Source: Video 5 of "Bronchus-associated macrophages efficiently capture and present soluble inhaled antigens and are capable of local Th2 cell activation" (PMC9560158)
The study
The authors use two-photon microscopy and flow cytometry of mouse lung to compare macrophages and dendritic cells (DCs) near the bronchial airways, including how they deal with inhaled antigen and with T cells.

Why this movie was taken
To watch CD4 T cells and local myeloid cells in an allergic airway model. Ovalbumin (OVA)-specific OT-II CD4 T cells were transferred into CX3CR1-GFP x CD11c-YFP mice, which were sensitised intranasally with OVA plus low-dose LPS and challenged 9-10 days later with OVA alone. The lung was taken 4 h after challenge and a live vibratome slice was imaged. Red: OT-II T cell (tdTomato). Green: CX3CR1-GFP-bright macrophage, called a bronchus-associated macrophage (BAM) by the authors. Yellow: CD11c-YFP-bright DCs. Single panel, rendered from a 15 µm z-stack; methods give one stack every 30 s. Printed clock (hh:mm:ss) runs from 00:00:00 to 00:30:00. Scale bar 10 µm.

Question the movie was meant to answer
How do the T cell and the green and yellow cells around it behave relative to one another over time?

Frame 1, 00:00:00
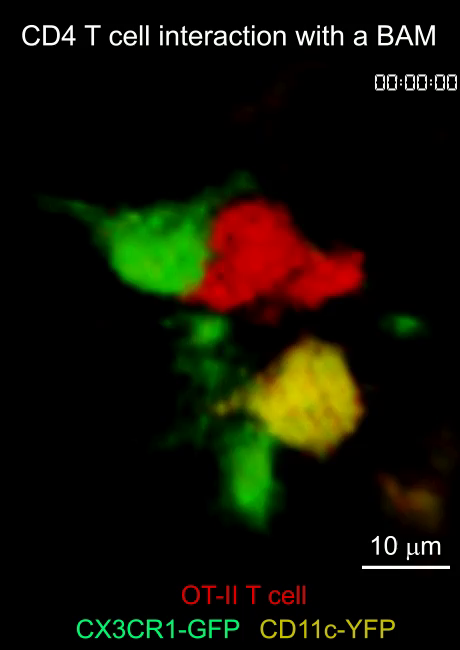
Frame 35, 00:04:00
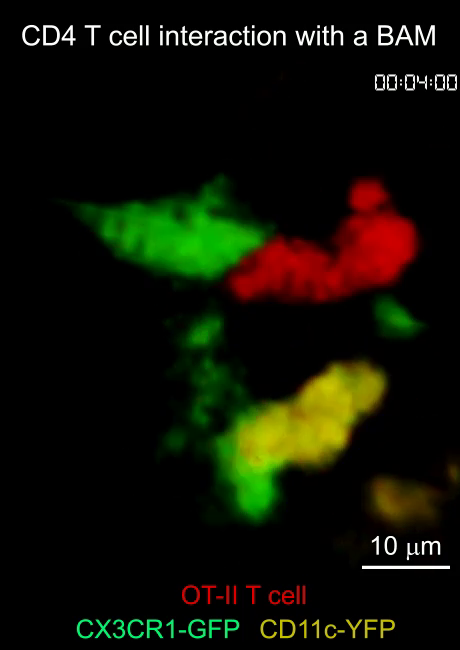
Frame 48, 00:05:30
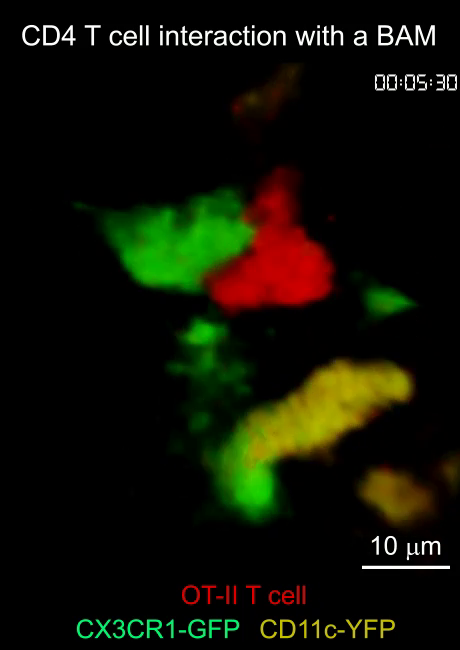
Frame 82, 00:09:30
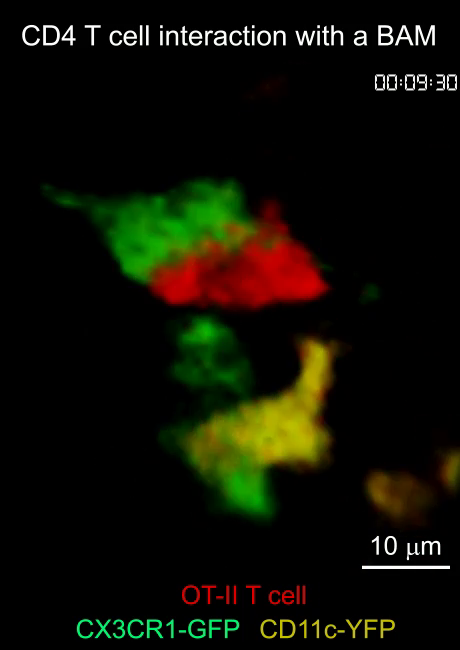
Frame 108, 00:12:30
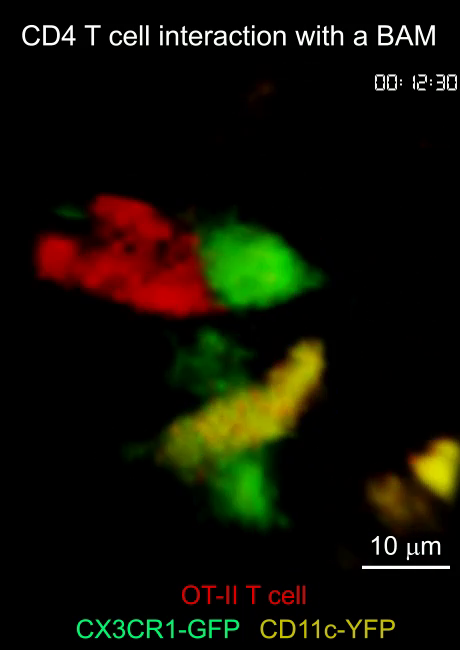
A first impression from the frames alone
Both partners stop at the same nearly straight line, suggesting an unlabelled structure confines the pair. Seen: through stretching, embracing and three side exchanges, the pair's edge facing the web cell stays within roughly 2-3 µm of one line (compare 1:30, 8:30, 12:00, 16:00, 22:30, 30:00). The opposite edge rises and falls freely. Whichever cell lies on this side is flattened, including the BAM at 11:00-12:30 and 26:30-28:00. A narrow dark gap to the web cell nearly always remains. Known: collagen, basement membrane and vessel or airway walls can guide and confine leukocytes. Inferred: the T cell may be sliding along a tissue border or inside a pocket, so staying with the BAM could partly reflect geometry rather than recognition. The notes name confinement as a possibility but do not describe this border.

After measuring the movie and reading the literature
One steady edge beneath a moving cell pair
In one 30-minute recording, the lower edge of a T cell and the macrophage it touches stayed within a micrometre of one level in 55 of 61 images while the cells swapped sides, but whether unseen tissue holds that edge is untested, and single cells in other recordings often have one steady edge too.

What cannot be tested comes first. No collagen, vessel or transmitted-light signal is shown and depth is projected away, so neither a border nor its effect on contact time can be checked in this movie.

What is seen, in one pair: an OT-II T cell and a BAM stay in contact for 30 minutes and change sides three times, yet the pair's lower edge lies within 1 µm of its median in 55 of 61 stacks, against 22 for the upper edge, 22 right and 18 left. SD is 0.62 µm below and 1.74 above. Drift and clipping do not explain it.

Do both partners stop at the same line? On the right, yes: the T cell's edge is within 1 µm in 36 of 39 stacks and the BAM's in 18 of 18, though these come from only two BAM visits. On the left, no: the BAM reaches the line in 0 of 9 stacks, stopping about 2 µm short. The edge is a shallow arc; a T cell bulge passes it by up to 3.6 µm around 20:00-21:00, and a DC process from below rises to its level at the right end. The BAM flattening was absent in 7 of 7 stacks.

Controls weaken the inference. In Video 6 the T cell travels and keeps no border for 30 minutes, but ten-minute windows are just as one-sided. In Video 7, 8 of 10 BAMs and 5 of 11 DC tracks have a quiet-side ratio as low as this pair's. One steady edge is therefore ordinary; what remains unusual is that two cells share it through exchanges. Nor did collagen predict the quiet side in Video 7 (4 of 10 BAMs, 4 of 11 DC tracks); that test is weak, being projected and without a positive control.

I put unlabelled tissue on one side at about 40%, one-sided adhesion at 30%, a neighbouring cell at 15%, the rest chance or display. One border with an open upper side would not alone explain why the T cell stays.

The paper shows stills of this sequence in Fig 7E but does not describe the edge; its interaction times lengthen after challenge. Lung effector T cells following vessels is published (PMC5647329), as is longer T cell-APC contact when T cells are confined in skin (PMC7393769). What is left is a single, modest example. The deciding check is the original 3D stack with any second-harmonic or transmitted-light record, and unpaired T cells at the same line.

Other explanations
1) One-sided adhesion or anchorage: the base is held and free sides ruffle, no wall; about 30%. For: equally one-sided steadiness is common - 8/10 BAMs and 5/11 DC tracks in Video 7, 10 min windows of the Video 6 T cell and the slender DC here (0.25 each). Against: the steady side persists as the T cell slides about 25 µm and the partners exchange places.
2) A neighbouring dim or unlabelled cell, including the GFP web cell, is the stop; about 15%. For: web lies 1-2 µm below with a steady top (SD 0.49 µm). Against: the edge stays level beyond the web's columns.
3) Chance or elongated shape in projection; about 12%. For: one pair, direction chosen post hoc, two BAM visits, p rises to 0.015. Against: top versus bottom is the matched comparison for elongation.
4) Drift, display or clipping; about 3%. Tests negative; labelled cells continue below. A tilted rendering is not wholly excluded.

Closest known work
Nearest, opened: PMC5647329. CD8 effector T cells in inflamed mouse lung; persistent and confined cells often move along labelled vessels, and some cross them. Same: structure-guided effector T cells in lung, two-photon. Differs: CD8, LPS injury, vessels labelled, no macrophage partner.
Opened: PMC7393769. CD4 Th1 cells follow fibronectin and collagen in skin; blocking fibronectin deposition confines them and lengthens T cell-APC contacts. Same: confinement can lengthen contacts. Differs: skin, perturbation.
Opened: PMC9715433. Lymphocytes crawl in a narrow perivascular channel of lymph node venules.
Title/abstract only: PMC11837973, PMC6440485.
Left as new: only that, in one pair, a T cell and a lung macrophage share one steady edge while exchanging places.

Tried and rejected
Drift, clipping, structural signal in displayed channels: none found. BAM flattening: rejected, 0/7. 'Both partners along the whole line': rejected on the left, BAM 0/9. Collagen as predictor of the quiet side in Video 7: not supported (BAM 4/10, DC 4/11). A two-sided empty lane: nearly empty at x=250-290 but occupied by web and DC process elsewhere, not claimed. Early segmentations split or merged the pair; rebuilt and repeated at three thresholds. First Video 6 script failed on the scale bar, rerun in a check. The in-movie DC mask was cropped at its right side early on; its vertical values only are used.

